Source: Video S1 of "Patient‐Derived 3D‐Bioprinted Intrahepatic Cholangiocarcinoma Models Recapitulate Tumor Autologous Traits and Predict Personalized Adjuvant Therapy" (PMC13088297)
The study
The authors isolate primary cells from surgically removed human intrahepatic cholangiocarcinoma (a bile-duct cancer of the liver), print them in a gelatin/hyaluronic acid hydrogel (6.5% GelMA, 0.5% HAMA) cured with 405 nm light, and culture the constructs for comparison with the parental tumour and for drug testing.

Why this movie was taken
It belongs to the description of how printed constructs look in culture. The text cites Video S1 for patient sample ICC05, in a passage about the first week or so after printing; the exact day filmed is not stated. Single panel, apparently transmitted light (bright-field), with no fluorescent marker; colours report no label. Printed constructs are grids of 5 × 5 × 0.8 mm. No clock or scale bar is visible in the frames supplied. The paper does not say whether the movie is a time-lapse or a live recording with focus or stage moved, so changes between frames may not be changes in the cells.

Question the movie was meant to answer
How do the tumour cells look, and how are they arranged, inside the printed hydrogel?

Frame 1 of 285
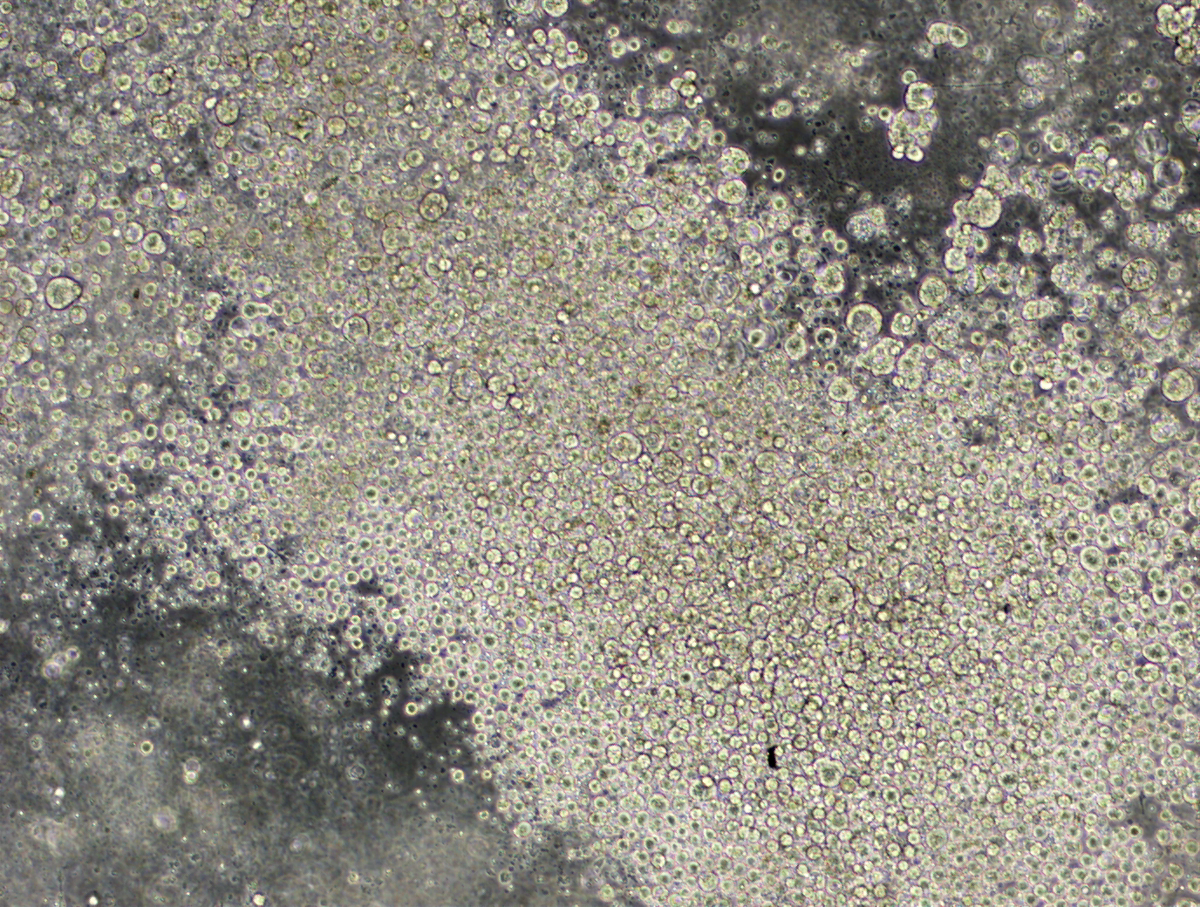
Tumour cells from a patient's intrahepatic cholangiocarcinoma have been suspended in a photocured gelatin/hyaluronic acid network, which holds them in three dimensions. In general, gelatin offers integrin-binding and protease-cleavable sites and hyaluronic acid can engage CD44, while cholangiocarcinoma cells, being epithelial, tend to join through cadherin junctions. Cells that survive isolation, printing and curing may therefore proliferate or gather into compact clusters, with nutrients reaching them by diffusion. The movie asks what form and arrangement the cells take in this matrix.

Here most cells are rounded and refractile, with no obvious spreading or long protrusions, as expected of cells confined in a soft gel or not yet attached. They crowd into a broad, dense population, probably several layers deep since many lie out of focus, and thin out abruptly into sparsely populated regions on either side. Small, apparently single cells dominate one margin; at the opposite margin larger round bodies and lobed, grape-like groups suggest multicellular aggregates. Whether these grew clonally, assembled from neighbours or survived dissociation as clumps cannot be told from one frame. The sparse regions could be strand edges or unevenly loaded gel. Without markers, roundness proves neither viability nor tumour identity; stromal, blood or dying cells may be mixed in.

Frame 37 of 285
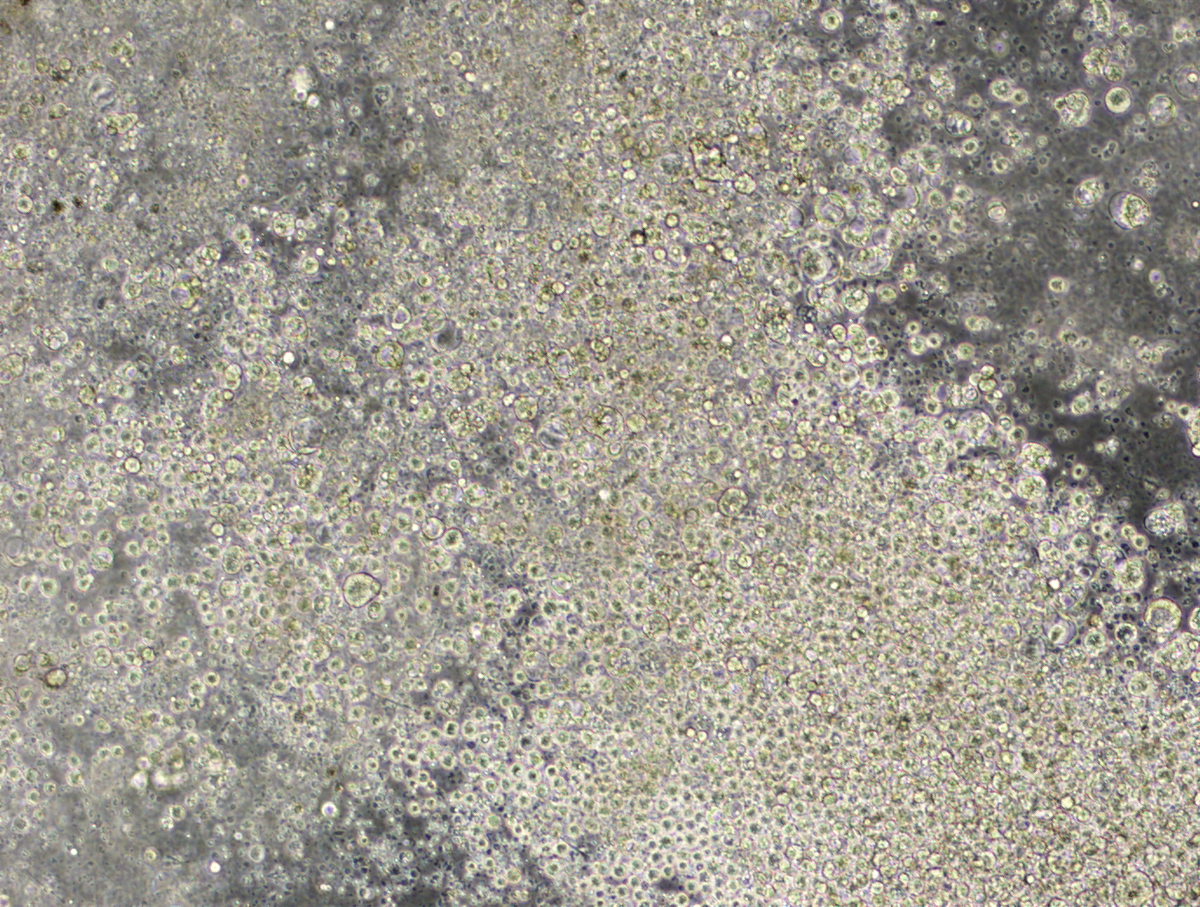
The tumour cells hold their positions while the view is still, with no division, migration or fusion visible, as expected if the gel or close packing restrains them. Cells then change appearance together and slide by as one field, which is refocusing and stage travel, so this is best read as a survey of the construct rather than growth.

Refocusing sharpens some cells as others blur, supporting the earlier idea that they are stacked through depth. Dark centres appear in many cells at once, so they should not be read as nuclei or lumens.

About half of the new view is ground already seen. The sparse gap bordered by larger bodies and lobed, probably multicellular groups is the same gap as at the start, carried across the view, so it is not an independent repeat of the arrangement. What is new shows the gap continuing, with isolated round cells and small groups inside it, while on the other side density fades more gradually, suggesting uneven cell loading or gel thickness. Scattered brownish, granular bodies may be dying cells, pigment or debris; without a viability stain this is a guess.

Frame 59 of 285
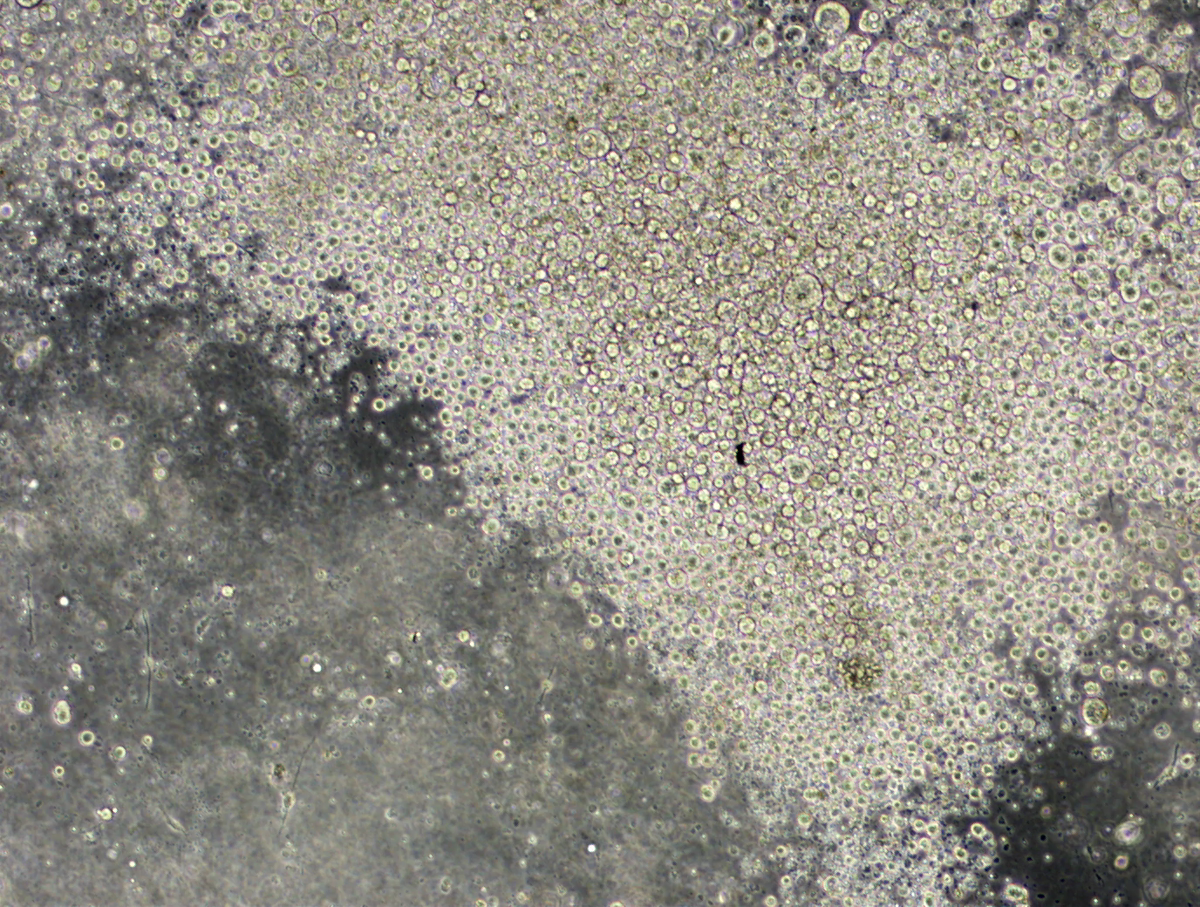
The rounded cells stay embedded and keep their neighbours. The view travels back over the dense band seen at the start and stops about a third of a field further along it: the opaque black body and the packed cells around it return with the same spacing, to within a small fraction of a cell diameter, so none has visibly divided, migrated or joined a cluster meanwhile.

The dense population narrows to a tongue between two sparse zones. Its small, even cells on one flank and larger round bodies on the other are the same gradient as before, not a second example of it. It could reflect settling or sorting before curing, or different growth conditions at the two edges; a still survey cannot separate these. A compact, granular, grape-like body near the tip may be a multicellular aggregate or a degenerating clump.

The newly shown part of the sparse zone holds a few cells that are not round. At least four have a small refractile body drawn out at both ends into thin, tapering processes, which a scratch or gel fibre would not show. They have probably spread or polarised where they have room. Fibroblasts carried over with the tumour are plausible, since stroma is abundant in cholangiocarcinoma (PMC9378822), but elongated tumour cells are possible. The earlier impression of uniformly rounded cells needs qualifying.

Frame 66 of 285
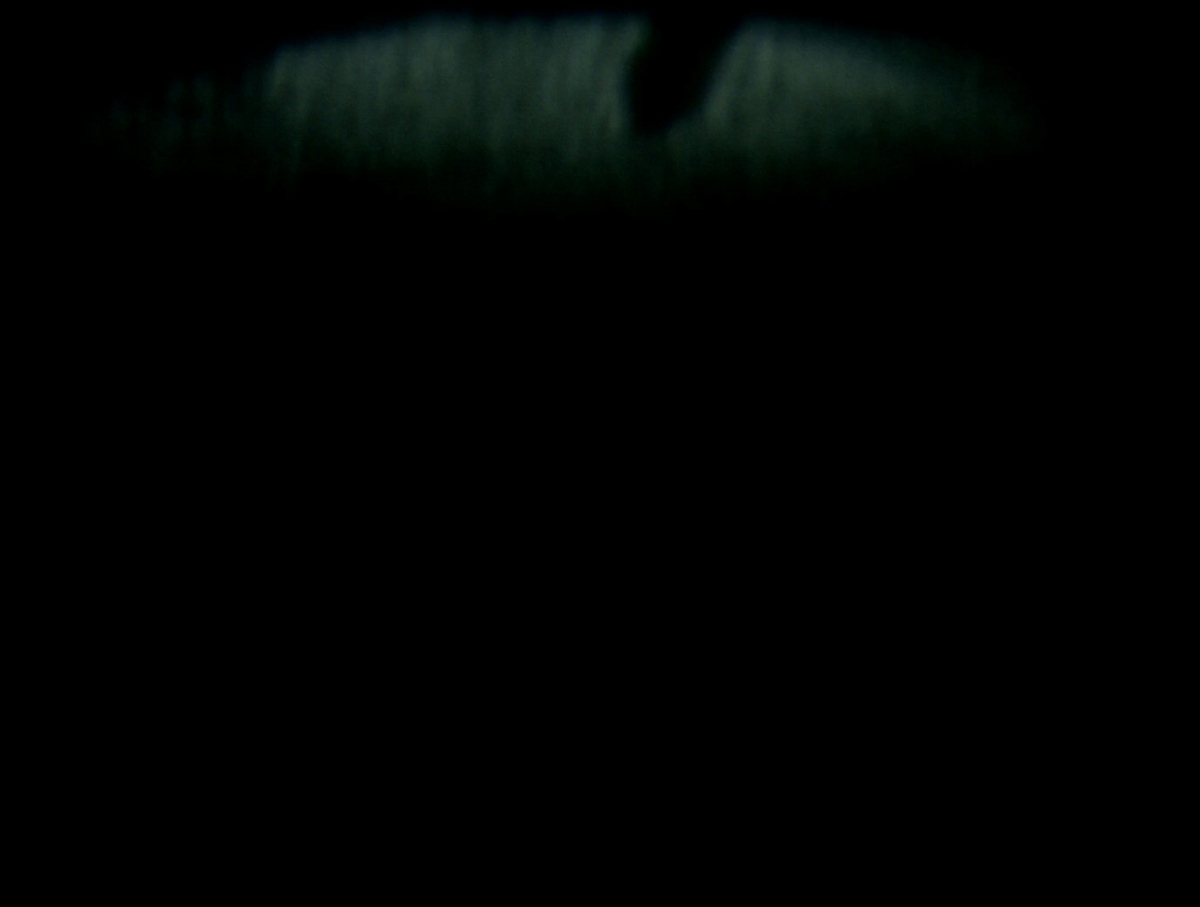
No change in the tumour cells can be read here: the view has left them. The dense and sparse populations vanish together within a frame, far too abruptly for death, detachment or gel breakdown, which should leave rounded cells, fragments or torn matrix behind. Instead, small scattered objects, possibly loose cells or debris, smear into parallel streaks. The field then goes wholly black, wholly saturated, and dark again, with curved, cell-free bands and finally only the edge of a lit disc.

Such rapid swings between black and white, with curved rims, fit an objective lens being turned across the light path, although a vessel wall crossing it is possible. The dark field therefore says nothing about necrosis, cell density or the end of the gel. This supports the earlier reading of the movie as a live survey. If the objective is changing, cells may look larger or smaller when they return, so a difference in size or spacing should not be taken as growth.

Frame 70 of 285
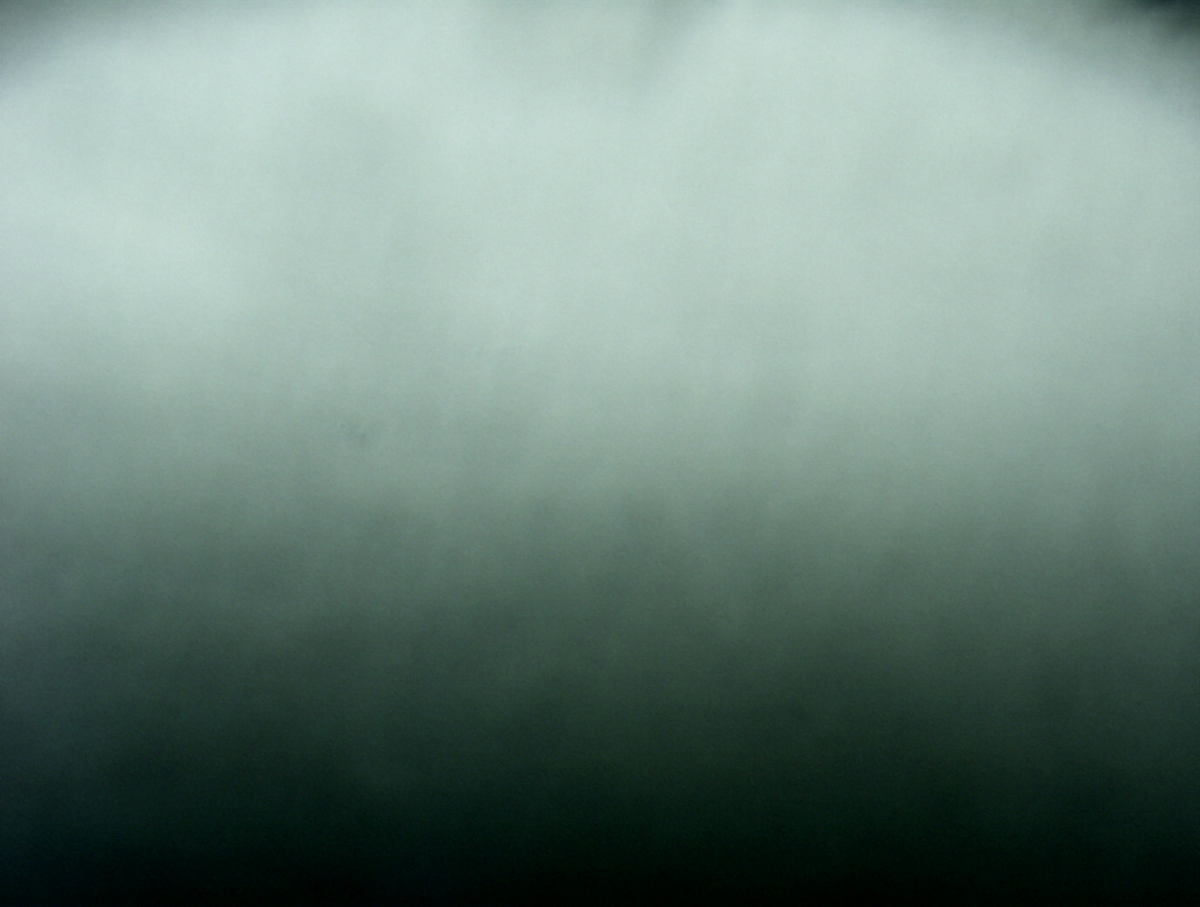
The tumour cells remain out of view, so this interval says nothing about their survival, growth or arrangement. After further black frames, light returns in a single step as a smooth gradient with no cell outlines, clusters or gel edge that can be resolved, much faster than any cell population or hydrogel could change. The curved upper rim again suggests the edge of an aperture entering the light path, as when an objective is turned, though a vessel rim is not excluded.

The featureless haze should not be taken for cell-free gel, since cells lying far from the focal plane would also blur away. Whether the same construct comes next, and at what magnification, is still open.

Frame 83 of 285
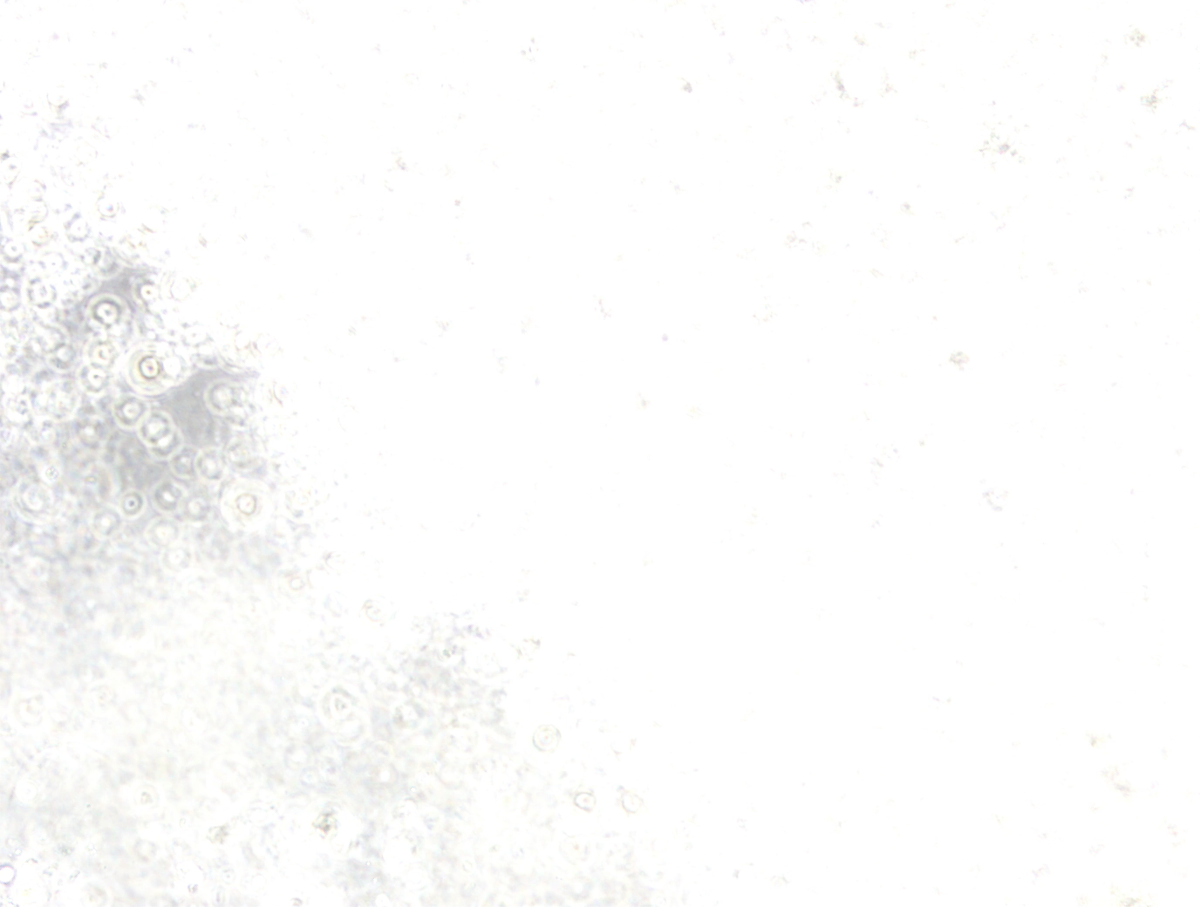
The tumour cells return only in part, because most of the field is saturated after about a dozen blank white frames. What shows is the sparser side: a darker, lobed area holding rounded bodies with no obvious spreading, ringed by defocus. The concentric rings should not be read as walls or lumens.

The notched outline of this darker area is that of the sparse zone seen beside the dense tongue before the interruption, now about twice as large. The same place has therefore probably come back at higher magnification, and the larger size is not growth.

The blank region beyond it lies where the packed population was. Dense cells scatter more light and would overexpose first, so the white there is probably crowded cells lost to saturation rather than empty gel, and the few specks in it are only the darkest points. The boundary is a density margin already known; nothing shows cells invading across it.

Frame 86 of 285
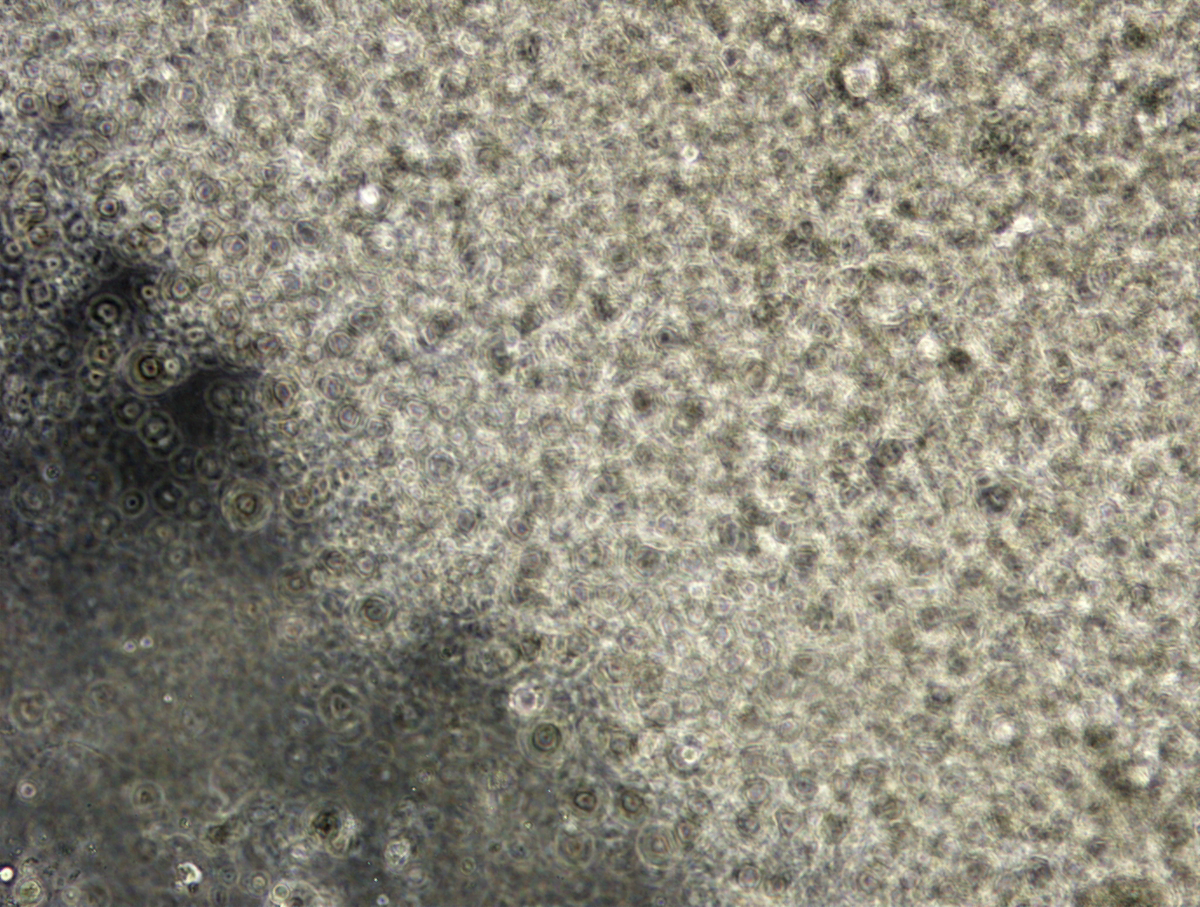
The tumour cells have not moved or multiplied; the exposure corrected itself, revealing a population that was already there. The same round bodies and touching pairs keep their exact positions, while the blank zone fills with closely packed, mottled, rounded units in a single frame, far faster than any cell could divide or migrate. This confirms that the white was saturation over the crowded side.

The cells therefore form a broad, continuous, crowded sheet or stack, probably several layers deep, since most are blurred and ringed by defocus. Some of the mottling could be gel texture or overlapping diffraction. The darker, lobed area is the sparse zone: it is darker because fewer cells scatter light there, and it should not be called necrosis. Its isolated cells are still well out of focus. No spread cells or clear lumens are resolved here, though blur and overlap could hide them.

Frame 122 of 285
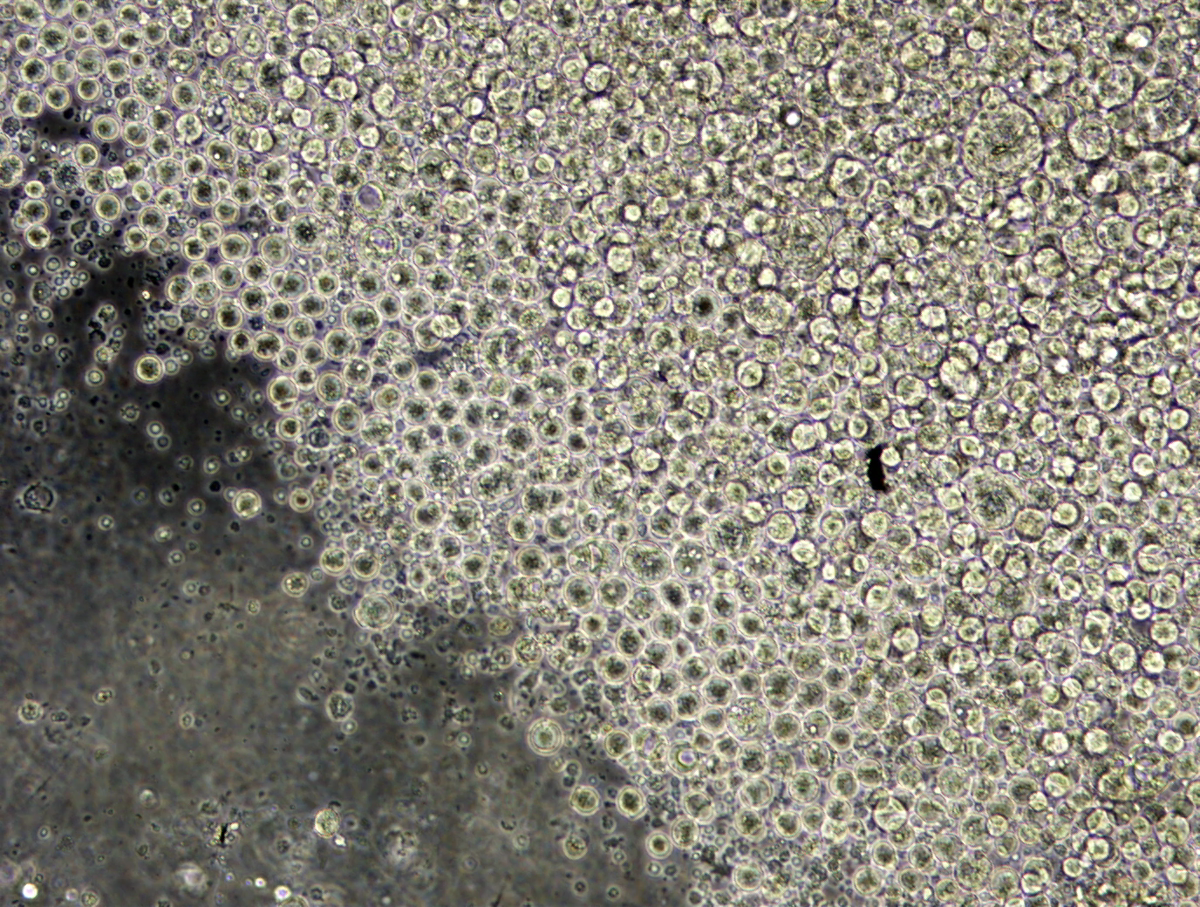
The tumour cells stay in place while focus is swept away from and then onto them, resolving the mottled layer into tightly packed, rounded cells with no spreading or visible division. They can now be recognised: the black body, the notched margin and individual cells are those seen before the interruption, at exactly twice the scale and with the same neighbours. This is the same population at higher magnification, not a new construct or grown cells.

Many cells sharpen almost together, so the idea of a deep stack is weakened: much of this population probably lies near one plane, perhaps settled before curing or layered on a surface. Near the margin, similar-sized cells meet in an almost hexagonal array, as spheres do when crowded; this need not mean epithelial junctions.

Farther inside, sizes vary more, and a few granular bodies reach several cell diameters. Their texture persists through refocusing, so it is probably real: multicellular aggregates, or swollen, degenerating cells. The smaller cells' centres switch from bright to dark with focus, so these are lens effects, not nuclei or lumens.

The sparse zone holds isolated round cells and specks, probably debris. Its ragged edge is a real drop in density, but nothing shows invasion across it.

